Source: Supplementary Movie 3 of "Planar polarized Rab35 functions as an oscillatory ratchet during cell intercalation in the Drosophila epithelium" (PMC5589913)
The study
The authors film the membrane-trafficking protein Rab35 in the epithelium of living Drosophila embryos during germband extension, when cells intercalate and the tissue elongates, and test how it relates to actomyosin, endocytosis and changes in cell shape.

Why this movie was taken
It tests Rab35 behaviour when Myosin II activity is reduced. The embryo expresses YFP:Rab35 and was injected with Y-27632, an inhibitor of Rho kinase (Rok), which activates Myosin II. Single greyscale panel; the only marker is YFP:Rab35. Weak signal along the plasma membrane outlines the cells; the authors call the brighter structures Rab35 compartments. Spinning disk confocal, one image per second for 10.5 min; many of the file's frames appear to be repeats. Anterior is left, dorsal up. No clock or scale bar is visible in the frames seen, and the exact time since injection is not stated. No control embryo is shown in this movie.

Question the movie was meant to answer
How do Rab35 compartments behave over time, in number, shape, size, position and persistence, when Myosin II activity is inhibited?

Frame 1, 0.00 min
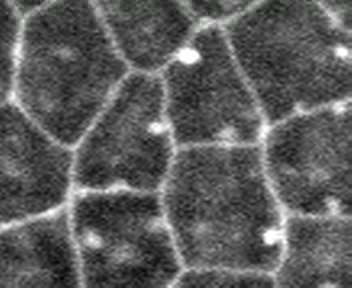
The germband epithelium is a sheet of tightly joined cells that normally elongates the embryo by exchanging neighbours. Interfaces between anterior and posterior neighbours shorten, and new ones grow along the head-to-tail axis. In earlier work, Rok phosphorylates Myosin II's regulatory light chain, and actomyosin then pulls on these junctions and pulses across the apical cortex. A shortening interface must also dispose of membrane. Rab35, a small GTPase linked in other cells to endocytic traffic, phosphoinositides and actin, is a candidate for coupling the two. Y-27632 reduces the Myosin II drive, so the movie can test whether Rab35 compartments still form, grow and disappear without normal contractility.

At this first moment the sheet is intact: YFP:Rab35 on the plasma membrane traces continuous cell outlines meeting at vertices. Rab35 is also concentrated in compact, rounded compartments, several abutting an interface and bulging into one cell, and in a low swelling along one dorsal–ventral neighbour boundary. Compartments sit on both interface orientations, while a fainter one appears separate from the membrane in this optical plane, though it could connect above or below. Rab35 compartments are therefore present under the inhibitor, but one frame cannot show whether they formed after injection, how long they last, or how fully Myosin II is blocked.

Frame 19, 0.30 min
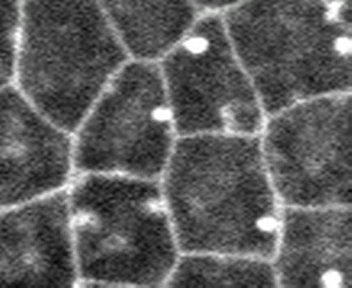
Under the inhibitor, the Rab35 compartments split into stable and short-lived ones within 18 seconds. The compact bodies against anterior–posterior neighbour interfaces stay attached to the same stretch of membrane, and some brighten. A diffuse swelling on one of these interfaces gathers into a distinct compartment, so Rab35 can still concentrate at the membrane with Rok inhibited. The low swelling on a dorsal–ventral neighbour boundary flattens, and several small swellings on other such boundaries disappear. Another above a similar boundary changes from a patch to a hook still joined to the interface, which probably means a folded or tubular membrane rather than a solid cluster.

The fainter compartment that looked detached now meets a cell interface, supporting the earlier suggestion that its connection lay outside the optical plane. Slight focus change could contribute to the brightening. Cell outlines and interface lengths barely change as the sheet drifts together, so this remodelling accompanies no visible junction shortening.

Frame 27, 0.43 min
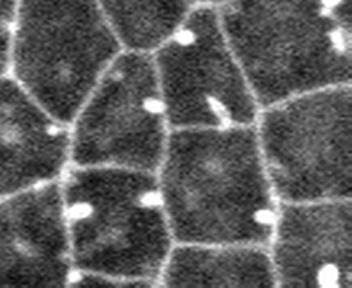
Rok inhibition is not stopping Rab35 from building compartments: over these 8 seconds several fill in while the established ones stay put. In one cell, two diffuse Rab35 patches on its opposite anterior and posterior interfaces steadily condense into dense, elongated bodies, still anchored to the membrane. The hook on a dorsal–ventral neighbour boundary loses its loop, brightens and lengthens into a straight rod, its base still on the junction. It is growing rather than short-lived, and the rod form supports a membrane tubule or infolding that accumulates Rab35, though one optical section cannot prove it.

A new small Rab35 punctum appears just off a vertex, then meets the adjoining membrane within seconds; it could be a vesicle arriving, or an infolding whose neck first lay out of plane. Outlines stay similarly bright, so focus alone is unlikely to explain the gains. Interfaces do not visibly shorten, so Rab35 is probably recruited upstream of, or independently of, strong Myosin II contraction.

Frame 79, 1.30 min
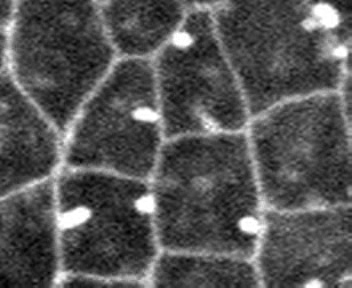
With Rok inhibited, Rab35 compartments diverge into persistent and collapsing ones. The paired bodies on opposite interfaces of one cell stay bright throughout. In contrast, the compartment on the upper anterior–posterior interface shrinks to a trace over about 30 seconds. The rod on the dorsal–ventral neighbour boundary thins and fades almost completely, so my earlier reading of it as growing rather than short-lived was wrong. Both return at the same sites by the end, the first as an elongated body, the second as a fainter fork. These sites probably reload Rab35 on membrane that remains folded, although their near-simultaneous return could partly reflect a focal shift.

A punctum appears beside a vertex, touches the membrane, then vanishes within about 20 seconds. The older punctum, at the dorsal end of a short anterior–posterior interface, enlarges about threefold by 0.85 min and is gone by about 1.3 min. As it fades, that interface starts to contract: it holds near 0.4 cell diameters until about 1.0 min and is roughly 30% shorter than at the start by 1.30 min. Some junction shortening therefore continues under the inhibitor, either because Rok is only partly blocked or because this step needs little Myosin II. The timing alone does not show that the punctum took up the membrane. No neighbours exchange.

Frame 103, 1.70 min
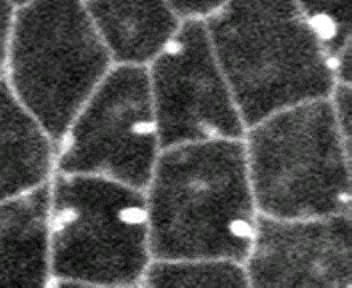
With Rok inhibited, even the compartments I called persistent empty and refill, so I would drop that fixed class: they cycle too, only more slowly. Both bodies on the opposite interfaces of one cell dim within about 4 seconds, then part ways. The posterior one refills steadily and ends longer, projecting further into the cell, while the anterior one keeps fading to a diffuse haze before rebuilding as an irregular body at the same membrane site. The abrupt first change could include a focal shift, but their later opposite courses at steady outline brightness point to local control, probably Rab35 loading and unloading on each membrane infolding.

As the pair dims, a punctum appears beside the neighbouring vertex, lasts about 16 seconds and nearly vanishes. The forked rod brightens, then fades again, and a low swelling on a dorsal–ventral boundary subsides. The short anterior–posterior interface at that vertex keeps contracting, from about 0.3 to 0.14 cell diameters, most of it by 1.5 min. The abrupt change near 1.33 min may exaggerate the speed, but the length does not recover by 1.70 min. In other Y-27632-treated germbands, productive vertex movements also occurred but were offset by backward ones (PMC6037471); here I see no reversal yet. No neighbours exchange.

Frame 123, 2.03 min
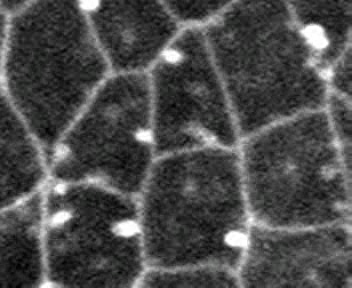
With Rok inhibited, Rab35 compartments keep remodelling at fixed membrane sites, but part of this change is probably a shift in optical plane. Within about 4 seconds, compartments in several cells switch together. The rod brightens, a dorsal–ventral swelling rounds up, and the swelling on the oblique interface above the left-hand vertex vanishes. All three then drift back toward their earlier state. That synchrony weakens my claim that such brightness cycles are mainly local loading and unloading.

Other changes last longer. The irregular body on the anterior interface condenses into a compact ellipse with a gap from the membrane, then shrinks and tilts back toward it, perhaps on an infolding whose neck lies out of plane. Its posterior partner shortens, then extends again from its own interface. A punctum beside the left vertex persists for over 12 seconds, dimming slightly. The contracted anterior–posterior interface there holds at about a third of its starting length, neither closing nor re-extending, so its shortening has outlasted both abrupt switches. No neighbours have exchanged.

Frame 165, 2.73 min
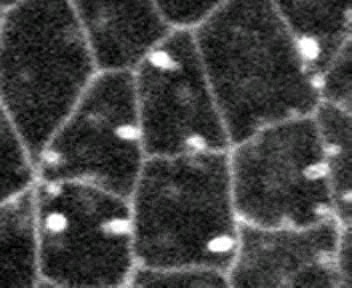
With Rok inhibited, Rab35 compartments assemble and empty on separate schedules, which restores some weight to local control after the synchronous changes in my last note. A low swelling on a dorsal–ventral boundary rounds into a bright compartment within about 7 seconds, spreads along the membrane, then flattens over half a minute. Meanwhile the posterior partner of the paired bodies nearly empties and refills, while the anterior one stays bright and rounds up across a clear gap from its interface. Elsewhere a compartment appears within 7 seconds, lasts about 30, and collapses equally fast.

The rod refills and condenses into a compact body near its original boundary, so this site keeps recruiting Rab35. In the right-hand cell, a diffuse patch resolves into a ring with a dim centre, suggesting Rab35 coats membrane around a lumen, as expected for an infolding seen in cross-section, though a large vesicle would look similar.

Junctions remodel as well. A tiny anterior–posterior contact between the upper middle and right-hand cells, about 0.15 cell diameters at the start, closes by about 2.5 min, leaving four cells meeting at one point. The short interface at the left vertex also closes almost to a point. No new contact forms at either site yet.

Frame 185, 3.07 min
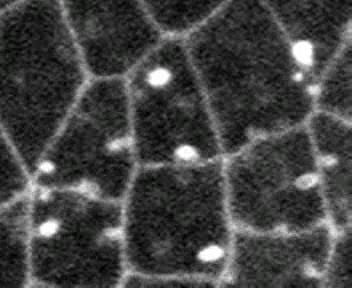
With Rok inhibited, Rab35 compartments still change their relation to the membrane quickly. In the upper middle cell, the compartment beside the oblique interface draws in its pointed tail and rounds up within about 4 seconds. It then sits deeper in the cell with a clear gap from its interface and keeps its bulk for about 13 seconds. Rab35-coated membrane may have pinched off here, but a neck outside the optical plane would look the same.

Loading also diverges locally. The body on the nearby anterior–posterior interface stays bright, then drops within 3 seconds to a faint rod still joined to the membrane, while the former rod site next door, mottled and dim earlier, enlarges. A focal shift could contribute to that last step. In the lower right cell, a compartment brightens within about 7 seconds and then fades to haze. The ring in the right-hand cell keeps its dim centre beside the same interface, which favours an anchored infolding over a free vesicle.

No neighbours exchange, and the left vertex stays unresolved.

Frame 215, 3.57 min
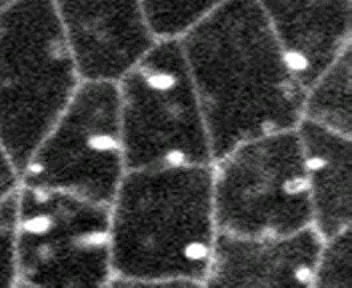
With Rok inhibited, the Rab35 compartments that had emptied reload at their original membrane sites. The faint rod in the left-hand cell and the posterior body in the cell below it both refill within about 10 seconds into dense, elongated bodies joined to their interfaces. The first stays bright, while the second begins to fade at its free tip. A swelling on the boundary between these cells flattens meanwhile, so a focal shift alone is unlikely to explain the refilling.

The rounded compartment in the upper middle cell regains a tail to its oblique interface, which weakens my suggestion of pinching off and favours a neck that was out of plane or depleted of Rab35. The anterior body in the lower left cell likewise closes its gap with the membrane. At upper right, a two-lobed compartment becomes one compact body as nearby puncta disappear, perhaps by fusion or retraction of one infolding.

No neighbours exchange.

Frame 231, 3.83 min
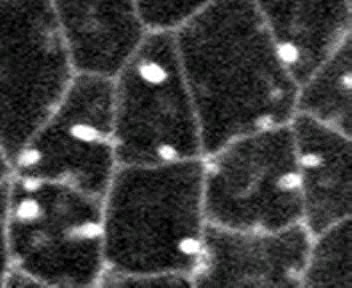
With Rok inhibited, Rab35 redistributes along its infoldings as well as loading and emptying. In the left-hand cell, the dense body at the posterior interface moves inward over about 16 seconds, drawing out a dimmer stalk that still flares onto the membrane. This is the clearest evidence so far for a tubular infolding with a Rab35-poor neck, although one section cannot show that its lumen is open. The compartment in the upper middle cell loses its tail again and rounds up while staying just as bright, so its apparent detachment is reversible.

Beside the left vertex, the small compartment above the boundary steadily enlarges while the one below sharpens. The ring in the right-hand cell fills in until little of its dim centre remains, either because its lumen narrows or because the section now cuts through its wall. The lower right compartment fades to haze meanwhile, so these sites remain independently timed.

No neighbours exchange, and none of this remodelling visibly shortens junctions.

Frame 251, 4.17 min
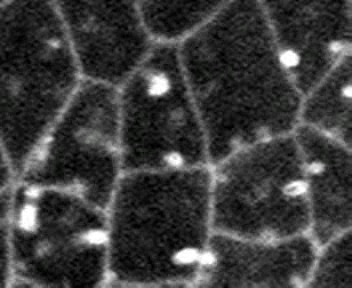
With Rok inhibited, the Rab35 infoldings can empty within seconds and then behave differently from one another. The stalked body in the left-hand cell keeps its bulk at first, then Rab35 shifts back along the stalk toward the interface, and within about 7 seconds only haze remains. Several sites change together around 4.00 min, so a shift in plane may contribute. Afterward the posterior body in the cell below refills while the stalked one stays hazy, which favours real Rab35 loss there.

The anterior body of that lower cell abruptly swings from compact to a rod aimed at the small compartment on the dorsal–ventral boundary and nearly meets it, so the two may share one infolded membrane. In the central lower cell, a diffuse patch at the posterior interface condenses into a second bright lobe beside the existing body. The ring's dim centre returns, so its earlier filling was probably a matter of section rather than lasting lumen loss.

No neighbours exchange.

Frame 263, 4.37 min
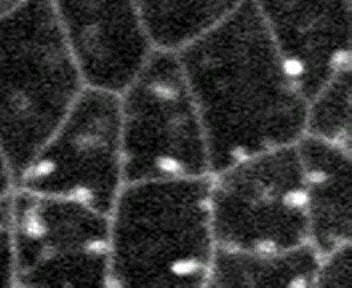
With Rok inhibited, the Rab35 compartments show both a synchronous switch and slower local changes. Around 4.25 min, compartments in several cells change together: the upper middle one dims and flattens, the small one beside the left vertex and the posterior body below it fade, and a knob on the right-hand cell's dorsal boundary sharpens. The sudden timing suggests a plane shift, although the round compartment at upper right stays bright.

The second lobe in the central lower cell begins fading before that step and does not return, so it was probably a brief Rab35 load. Afterward, the compartment in the left-hand cell condenses over about 6 seconds into a dense body again, while the anterior body below it loses Rab35 and becomes mottled; a plane shift alone does not easily explain these opposite courses. A swelling on the right-hand cell's ventral boundary briefly shows a small ring, again suggesting Rab35-coated membrane around a lumen.

No neighbours exchange.

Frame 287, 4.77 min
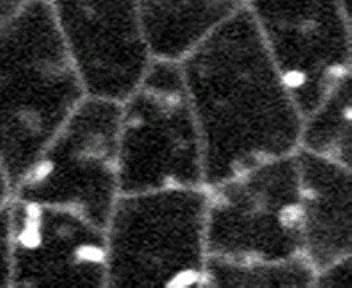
With Rok inhibited, Rab35 loads strongly onto both compartments of the lower left cell while neighbouring sites empty. Its anterior body was mottled, with a faint stalk. A small bead then appears at the dorsal–ventral boundary near the left vertex, and within about 4 seconds Rab35 fills the gap, leaving a dense column from boundary to body. This strengthens my suggestion that body and boundary share one infolded membrane, whose neck had been poor in Rab35. The posterior body brightens and lengthens over the same 12 seconds or so.

Meanwhile the swelling on that boundary flattens, and the compact body in the upper middle cell shrinks to a small peak on its ventral boundary, so a focal shift alone is unlikely. The right-hand cell's compartment enlarges into a dim-centred ring, consistent with a widening lumen or a different cut through it.

Where the upper middle and right-hand cells lost contact, the membranes now look offset: the cells dorsal and ventral to that point begin to touch. A small neighbour exchange may be starting under the inhibitor, though the new contact is barely wider than a cell outline.

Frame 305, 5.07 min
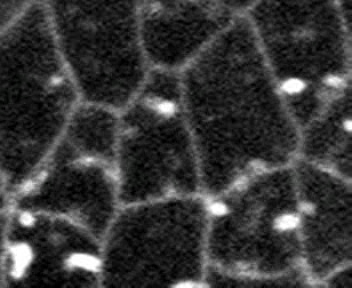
With Rok inhibited, Rab35 clears from the middle of the column in the lower left cell, splitting it into two compartments. The link becomes mottled within about 6 seconds and a gap opens by 9 seconds, leaving a round bead at the dorsal–ventral boundary and a thicker body beside the anterior interface. The neck may have lost Rab35, left the plane or been cut; its earlier filling and emptying favours the first two, so a single shared membrane remains unproven.

Neighbouring sites follow different courses. In the cell above, the anterior compartment fades and flattens, while posterior haze condenses, then thins into a curved arm reaching the interface, resembling an infolding emptying. Compartments form from diffuse Rab35 in the upper middle cell and beside the central vertex, and both persist. The right-hand ring contracts into a dense body within about 9 seconds, from lumen narrowing or a different section through it.

The new contact between the cells dorsal and ventral to the central vertex reaches about 0.1 cell diameters, with the new compartment lying at its posterior end. Rab35 therefore gathers where four cells are exchanging neighbours, though its glow makes the end of the contact uncertain and nothing here shows it drives the exchange.

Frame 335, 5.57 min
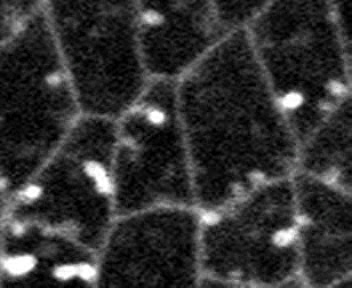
With Rok inhibited, Rab35 reloads an infolding that looked nearly empty. In the left-hand cell, the thin posterior arm fills within about 10 seconds from its junctional side inward, becoming a dense, curved body that stays bright for the next 20 seconds. The thin arm was therefore a transient low-Rab35 state, and its fixed base suggests the membrane fold outlasted its coat. The anterior compartment condenses as well, briefly spreads along its interface and compacts again.

In the cell below, the boundary bead fades over the same 10 seconds and stays dim while the anterior body remains bright and turns from elongated along its interface to pointing inward. If the two share one membrane, Rab35 is held differently along it. The posterior body narrows into two touching lobes, perhaps a constricting tubule, but not a clear split. The upper middle compartment regains a curved tail to its oblique interface, again favouring an intermittently visible neck.

The dorsal–ventral contact beside the central vertex widens to about 0.14 cell diameters, so the small neighbour exchange there appears to resolve even with Rok inhibited.

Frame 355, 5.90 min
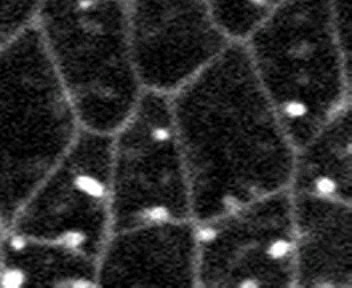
With Rok inhibited, Rab35 compartments reorganise together around 5.63 min, then follow separate courses. Within about 2 seconds the left-hand cell's anterior compartment drops to a trace, its posterior body shortens and swings from lying along its interface to pointing inward, diffuse Rab35 gathers into a knob on that cell's ventral boundary and a compartment on the next cell's, and the upper middle compartment loses its tail. The outlines change too, so a plane shift probably explains much of this switch. The anterior site stays nearly empty and both new compartments persist, but a lasting change of plane would look the same, so I cannot call it unloading.

Later, the upper right compartment nearly empties and refills within about 10 seconds while others stay bright, favouring local loading. The right-hand compartment passes from haze through a brief ring to a dense body. The two lobes in the lower left cell join as one arch during the switch before compacting, which weakens my suggestion of constriction.

The new contact at the central vertex persists at about 0.17 cell diameters. Farther dorsal, four cells meet almost at one point, with only a very short dorsal–ventral boundary between them.

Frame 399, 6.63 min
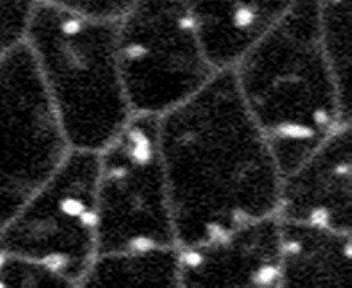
With Rok inhibited, Rab35 fills in the links between its compartments and the junctions, reinforcing the view that many are infoldings with intermittently loaded necks. In the left-hand cell, the dense posterior body sits at the end of a dim, cone-shaped base for most of the interval. Over the last 7 seconds or so, a bright lobe appears in that base, touching both body and interface. The upper middle compartment, round for the first 15 seconds, lengthens over the next half minute into a thick, bent body reaching its oblique interface, so its lost tail was again temporary. The upper right compartment stretches into a rod toward its anterior interface.

Rab35 also gathers at new sites: a faint peg emerges from the upper middle cell's anterior interface and lasts about 30 seconds, while haze at the upper right cell's posterior vertex condenses into a round compartment. These staggered starts favour local loading over one focal shift.

At the dorsal vertex where four cells nearly met, the dorsal–ventral boundary lengthens from about 0.13 to 0.2 cell diameters. Junction growth, the second half of a neighbour exchange, therefore also proceeds under the inhibitor; the contact it may have replaced lay outside the field.

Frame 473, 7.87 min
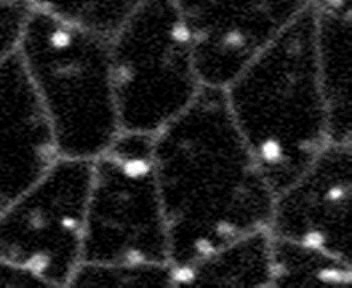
With Rok inhibited, Rab35 leaves most of one infolding while others persist. In the left-hand cell, the junction-side lobe disappears within 12 seconds and the body shrinks by 7.05 min to a small, still bright punctum that has not regrown by 7.87 min, so refilling is not always prompt. In the upper right cell, the rod draws in over 25 seconds to a compact body, then stays dense apart from its interface, while the compartment by the posterior vertex disperses. The upper middle body rounds up, then regains an arm to its oblique interface by 7.87 min, again favouring an intermittently visible neck.

In the far right cell, a faint strand briefly links a fading compartment with the steady one on its ventral boundary, perhaps one shared infolding.

Junctions keep remodelling. The dorsal–ventral boundary growing from the dorsal vertex reaches about 0.25 cell diameters, while the oblique interface beside the upper middle body shortens from about 0.5 to 0.4. Both change gradually over more than a minute, which argues against a single plane shift. The oblique contact remains, so no further neighbour exchange completes.

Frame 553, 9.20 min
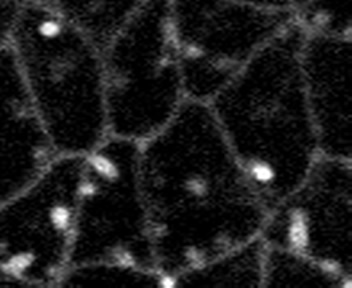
With Rok inhibited, Rab35 still builds large infoldings quickly. In the far right cell, the compartment on the ventral boundary flattens along the membrane. Within about 14 seconds Rab35 then lines a column rising from it, with a dense bead at either end, and by 9.20 min the column has thickened into a rod near the same base. This fits loading along a deepening membrane fold, though a tilted tubule entering the plane would look similar.

The punctum left in the left-hand cell regrows from about 8.1 min into a rod rooted at its old interface, so that site was dormant rather than lost. The body armed to the oblique interface empties to haze by 8.32 min, then refills at its junctional base by 8.98 min as a straight rod whose dim centre suggests a Rab35-coated lumen. Meanwhile a more dorsal compartment brightens, breaks into smaller puncta and disperses. Such separate courses favour local control.

The short anterior–posterior interface on the far right cell's anterior side contracts from about 0.3 to 0.2 cell diameters, and the oblique interface shortens further. Junction shortening thus continues beside growing compartments, though no exchange completes in this interval.

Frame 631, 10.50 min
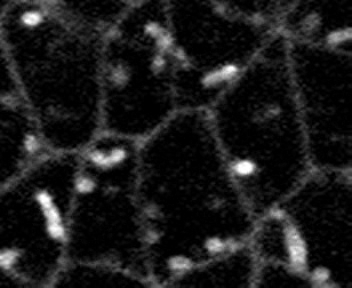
With Rok inhibited, Rab35 now coats longer tubular compartments in several cells. At the left-hand cell's posterior interface, a compact body splits into two lobes by 9.63 min and dwindles to one bead beside haze. A second bead then loads by 10.07 min, and the two join into a long rod rooted at the junction. Splitting here was therefore reversible, probably patchy Rab35 on one infolding, though parts could also leave the plane.

The nearby rod by the vertex lengthens, then bends into a crescent. The far right cell's column arches to a second contact near a vertex, so a single deepening fold may be too simple. At an oblique interface farther dorsal, haze condenses within about 13 seconds into a rod that lasts to the end.

The oblique interface beside the crescent shortens to about 0.2 cell diameters as the upper middle cell's dorsal boundary lengthens to 0.4, but no further exchange completes. Strong Myosin II activity is probably unnecessary for forming these compartments. In the paper's uninhibited embryo, about half as large a fraction of detected compartments outlasted a minute, which fits a Myosin II role in ending them, but scale and depth differ.

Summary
In the germband epithelium, cells normally exchange neighbours as actomyosin shortens junctions, and membrane must be removed from those interfaces. With Rok inhibited, Rab35 still concentrates in compartments at these interfaces. At 0.00 min they are mostly compact bodies. By 2.03 min several are larger, including a pair on opposite interfaces of one cell.

Compartments then brighten, empty and refill, often at the same membrane site. Necks appear and vanish, as between 4.77 and 5.07 min, so many are probably membrane infoldings unevenly loaded with Rab35. A dim-centred ring at 4.17 min suggests a lumen. Elongated bodies come and go around 4–6 min, compartments are most compact around 7–8 min, and by 10.50 min several cells hold long rods or crescents.

Synchronous changes around 1.33, 1.77, 4.00, 4.27 and 5.63 min probably include focal shifts, but neighbouring sites often take opposite courses.

Junctions also remodel. One anterior–posterior interface contracts from about 0.4 cell diameters to almost nothing between 1.0 and 3 min. A tiny contact closes by 2.5 min and, by about 5.5 min, is replaced by a dorsal–ventral contact, a small neighbour exchange. Two further interfaces shorten and another grows after 5.5 min. Contractility was therefore probably reduced rather than abolished, or these steps need little of it.

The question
The movie answers this partly. Under Y-27632, Rab35 compartments keep forming and remain mostly at or near interfaces of both orientations. Number changes modestly, from about 0.9 to 1.2 bright compartments per cell area, with different cells drifting into view. Typical length stays near 0.2 cell diameters throughout; only the longest tail grows, and the share longer than 0.4 rises to about 15% in the last minute. Persistence varies from seconds to nearly the whole movie: the upper right compartment is followed from 0.4 to 10.5 min, with one near-emptying at 5.75 min.

In the paper's uninhibited embryo, compartments also form, fluctuate and can be elongated, but a smaller fraction lasts over a minute (about 12–23%, against 28–51% here, depending on detection settings). This fits Myosin II helping to terminate compartments. It is one embryo each, at different magnification, and repeated refilling counts as persistence. Strong Myosin II activity is probably unnecessary for assembly, but remaining Myosin II activity was not measured.

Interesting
First, emptied sites refill, as the thin arm did by 5.57 min and the shrunken left-hand punctum did from 8.1 min. The fold may outlast its Rab35, or a local cue may rebuild it. I am moderately confident about the reloading, not its cause. Imaging a membrane marker with Rab35 in fast z-stacks, plus photobleaching, would help.

Second, rings (4.17 min) and a column reaching a second membrane contact (about 10 min) suggest hollow tubules, perhaps open at both ends. Tubular plasma membrane invaginations are known from Drosophila epithelial morphogenesis (PMC3753550). I am fairly confident of the ring, but unsure of the topology. Dextran in the perivitelline space, or correlative electron microscopy, would test whether lumens open outside.

Third, junctions shorten and neighbours exchange while compartments persist. In other work, Y-27632-treated germbands made productive vertex movements that were offset by backward ones (PMC6037471), whereas the first contraction here showed no lasting reversal while it stayed in view. I am confident of the length changes, less so of what drives them. Myosin II imaged together with Rab35, at graded inhibitor doses, would test whether residual activity explains it.

The late dimming of outlines and cytoplasm needs no shift of Rab35 into compartments: the uninhibited movie dims too, and bright compartments are saturated early here.

